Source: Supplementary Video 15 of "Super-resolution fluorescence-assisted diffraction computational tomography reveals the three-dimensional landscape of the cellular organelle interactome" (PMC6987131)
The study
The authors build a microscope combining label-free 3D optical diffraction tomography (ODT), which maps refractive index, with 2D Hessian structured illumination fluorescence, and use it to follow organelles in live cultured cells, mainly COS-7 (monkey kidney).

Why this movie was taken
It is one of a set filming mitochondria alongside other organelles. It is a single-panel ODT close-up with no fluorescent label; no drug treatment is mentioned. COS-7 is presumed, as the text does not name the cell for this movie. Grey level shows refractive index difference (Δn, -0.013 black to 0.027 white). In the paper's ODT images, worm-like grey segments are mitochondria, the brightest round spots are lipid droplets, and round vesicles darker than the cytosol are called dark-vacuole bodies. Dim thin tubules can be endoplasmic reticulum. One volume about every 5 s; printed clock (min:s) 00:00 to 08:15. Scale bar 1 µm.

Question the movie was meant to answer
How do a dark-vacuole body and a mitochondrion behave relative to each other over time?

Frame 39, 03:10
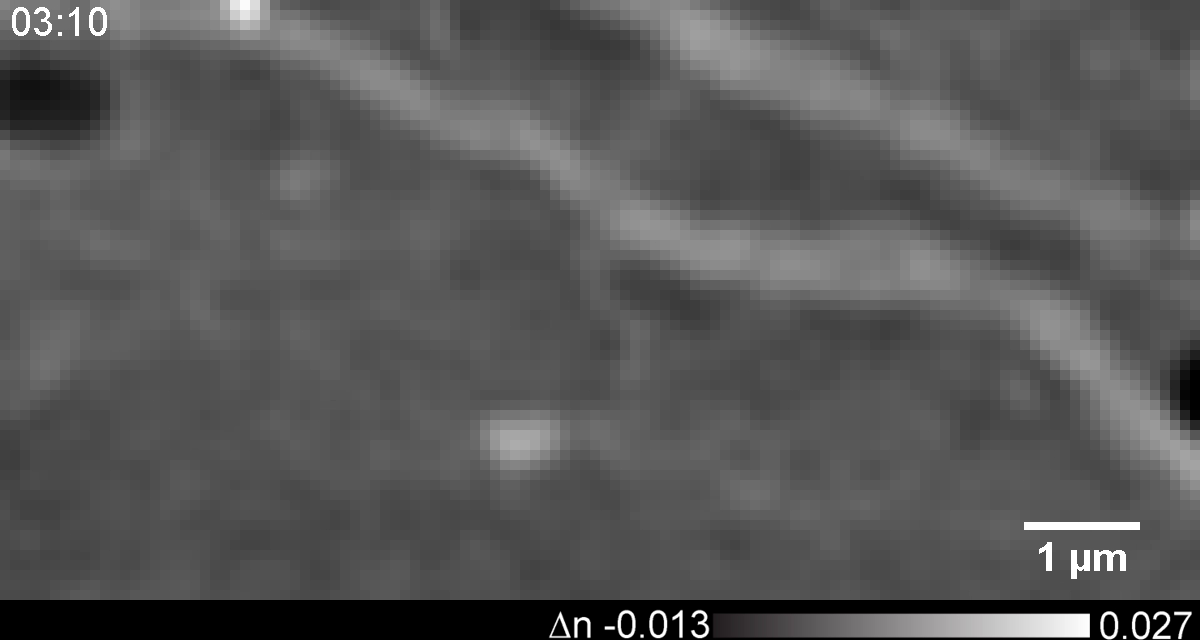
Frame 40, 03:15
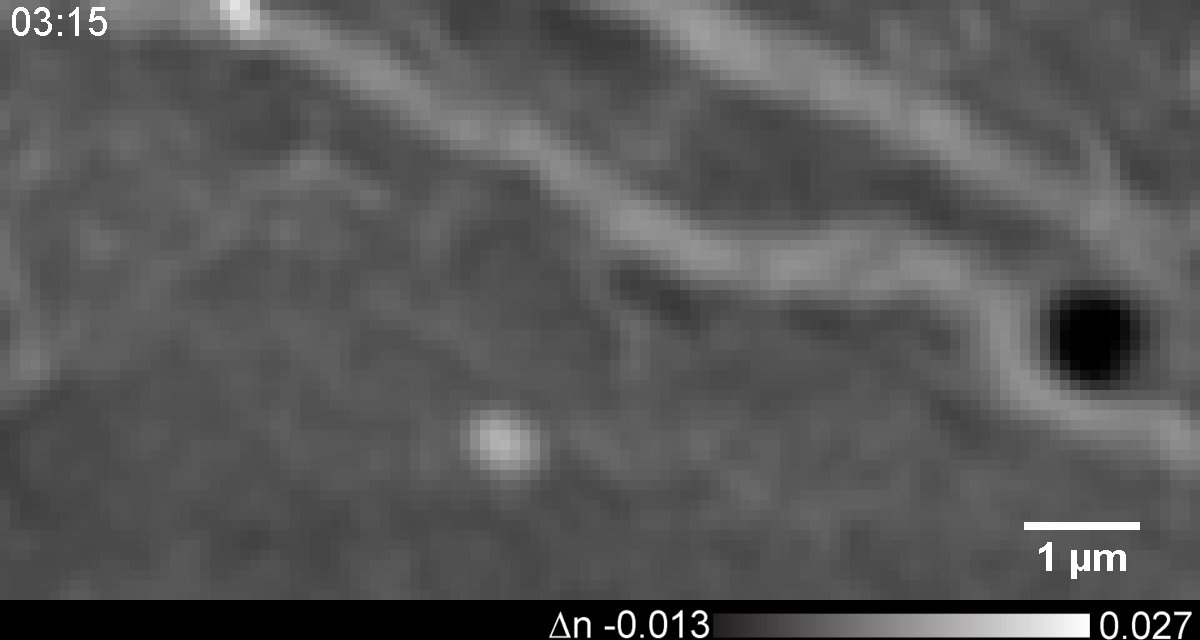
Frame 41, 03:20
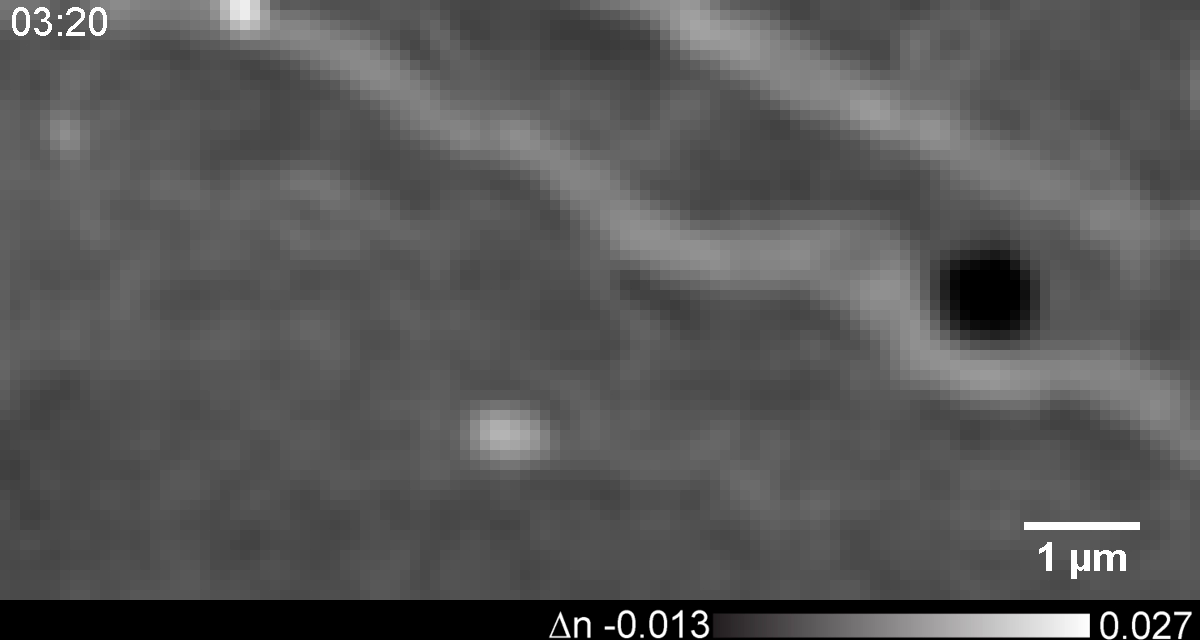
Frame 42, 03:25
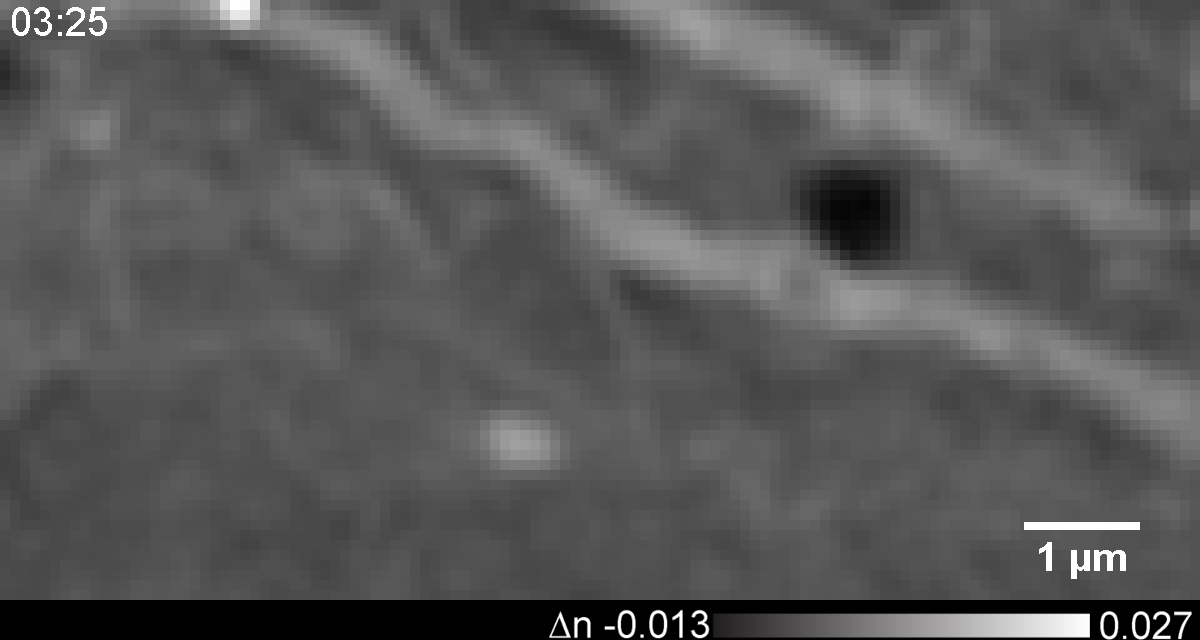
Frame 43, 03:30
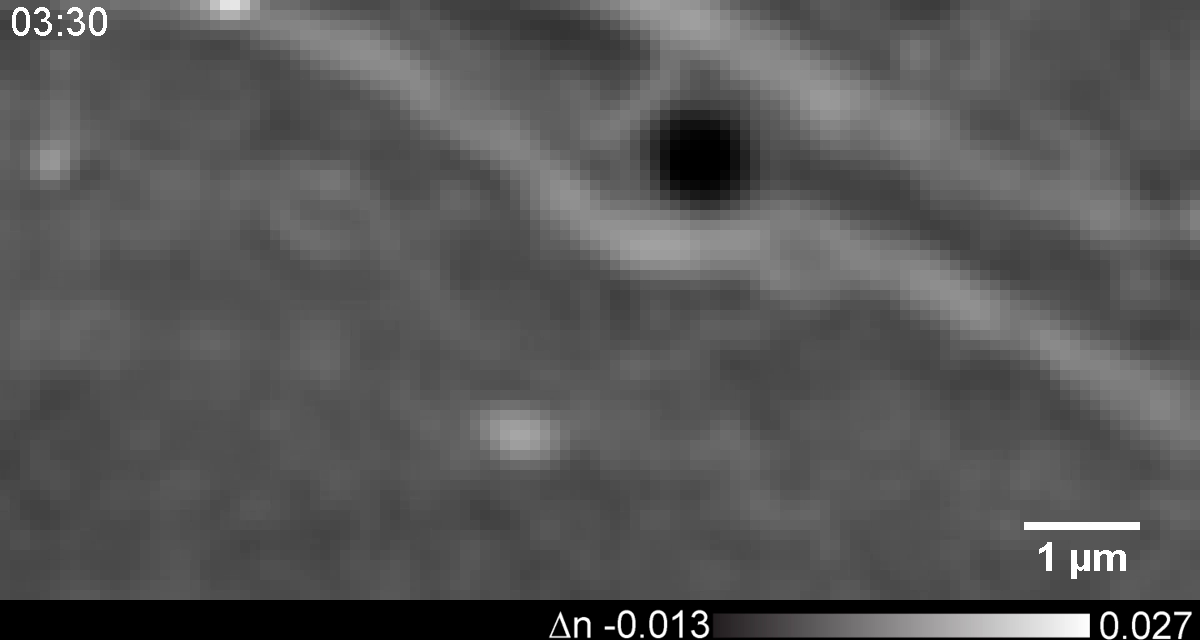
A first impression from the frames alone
A bend travels along the mitochondrion with a passing vacuole and springs back behind it. Seen: the second vacuole moves about 1 to 1.4 µm per 5 s from 03:15 to 03:35. The stretch of mitochondrion beside it is cupped outward by up to about 0.6 µm, and the stretch just passed returns by about 0.4 to 0.5 µm within one 5 s interval. Known: mitochondria are flexible and motors can carry micrometre-sized vacuoles. Inference: the vacuole pushes the tubule aside, and the tubule recovers elastically without being hauled lengthwise. Recovery speed and bend depth could give a label-free in-cell estimate of mitochondrial stiffness and of the force on the vacuole.

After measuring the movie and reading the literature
Passing vacuole dents a mitochondrion, which mostly springs back
In one filmed event, a 0.8 micrometre fluid-filled vacuole sliding along one mitochondrion pushed a travelling dent of about 0.3-0.8 micrometres into it, and behind the vacuole the tube moved most of the way back within about 5 seconds without being carried along, although it did not snap back where the vacuole later stopped.

What cannot be tested comes first. The film has one passage, one plane and 5 s steps, so relaxation time, depth, force and the motor or microtubule cause are all open. The test 'does the tube recoil after the vacuole parks and leaves?' came out against fast recovery: it stays 0.14-0.33 µm displaced for nearly a minute.

What is seen: a dark vacuole 0.8 µm wide enters between two long mitochondria at 03:10 and runs left at 0.20-0.28 µm/s to 03:35, then parks. The lower mitochondrion beside it is pushed away by 0.77, 0.74, 0.44, 0.43 and 0.33 µm in five successive frames. The excursion under the vacuole is positive in 5 of 5 frames, unmatched in 66 of 66 time-shifted controls, and its order ranks first of 120. By a stricter peak test only 3 of 5 frames beat every control frame. The next-frame return is 0.34-0.45 µm, above all controls in 4 of 5, and within 0.1 µm of the later line in 3 of 5. The observation is confirmed, with corrections: the dent can reach nearly 0.8 µm, is a broad shift at 03:25, and more than half of its mean size is present 5 s before the vacuole arrives.

Pushing is the best inference. The dent points away from the vacuole, the centre-to-midline distance is about 0.7 µm throughout, the upper mitochondrion hardly moves, and a first vacuole at gaps above 0.8 µm makes no consistent dent. A halo is too weak to fake it. But early displacement leaves room for a shared track or ER.

'Elastic' and 'not hauled lengthwise' are only partly supported. An internal spot shifts about 0.5 µm leftward while the vacuole travels about 5 µm. An older kink is not restored, and slow fading under the parked vacuole suggests remodelling.

In Video 14, 1 of 4 other movies, an arm folded round a vacuole flattens as the vacuole withdraws over about 10-20 s; the arm may be following it.

The source paper already says that such collisions change mitochondrial shape, and that in this movie a vacuole carried the mitochondrion. Carrying does not describe frames 39-54, and Fig 4f appears to show another field. Mitochondria bent by contacts and modelled collisions are known. What remains new is one measured travelling dent and its mostly quick return: an expected mechanical behaviour, and a prompt for faster imaging.

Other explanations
1. Vacuole tethered to and hauling the mitochondrion (the paper's 'carried the mitochondrion with itself'): 10% as main cause. For: contact is continuous, DB2 parks on the tube about 40-50 s, the internal spot shifts about 0.5 µm its way, and in Video 14 the arm follows the retreating DB. Against: dent bulges away from DB2, stretches are left behind in 5 of 5 frames, spot movement is a tenth of the vacuole's. Sliding adhesion on top of pushing is not excluded.
2. Vacuole follows, or is moved by, the same track or ER that bends the tube: 15%. For: 0.25 µm displacement one frame early, kink and thin tubules near x = 5.5 µm, and a downward slope at the right edge before DB2 is in view. Against: displacement still grows from lag -1 to 0 (0.25 to 0.43 µm) and own-minus-previous is 0.67 and 0.76 µm in frames 40-41.
3. Recovery is active (motors, contractile cytoskeleton) or viscoelastic remodelling rather than elastic: about 50%; slow fading under the parked vacuole favours this at that place; 5 s sampling cannot decide.
4. Imaging artefact (halo or motion in the scan): under 5% as whole cause. Rim of isolated DB1 is at most a few grey levels above background in 1 of 3 frames checked; the cup is continuous tube. Bright patches under DB2 in frames 42-48 may be halo or tilt.
5. Shared flow or whole-field drift: under 5%; upper mitochondrion moves only about 0.1-0.2 µm, pixel-level jitter.

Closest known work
Nearest: PMC6987131 (source, opened): vacuole collision changes mitochondrial shape; left as new is only the travelling dent with its measured size, zero-lag timing and quick return, in one event.
PMC10008531 (opened in passages): mitochondria as flexible filaments, apparent persistence length about 2 µm, shaped by contact with F-actin and vimentin; same contact-bending idea, different object, no organelle collision.
PMC13131547 (2026 preprint, opened in passages): model of mitochondria as bead-spring chains with bending and steric forces, deformed on collision and partly recovering alignment; theory, axons, mitochondrion against mitochondrion.
PMC10998583 (abstract only): tension on mitochondria drives fission; different outcome.
PMC2850365 (abstract only): forces on moving endosomes by magnetic microrheology; no mitochondrial dent.

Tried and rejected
NOT RUN because it cannot be from these files: relaxation time (needs sub-second frames), depth of vacuole and tube (single plane), microtubule label and nocodazole, force. RAN AND CAME OUT AGAINST: recoil at the parking place (0 of 1); cup shape in frame 42; strict peak test in frames 43-44; bend absent before arrival (0.25 µm already present). Contour length rises from about 6.8 to 7.0-7.1 µm in frames 39-41 and 43-44, but a fixed field window and changing tilt prevent calling it stretch. Internal-spot tracking was unreliable before frame 39 and after about 52 (negative contrast, and also negative in 41 and 45); straightened pictures were used there. In Video 14 DB position was measured but the arm was judged by eye.

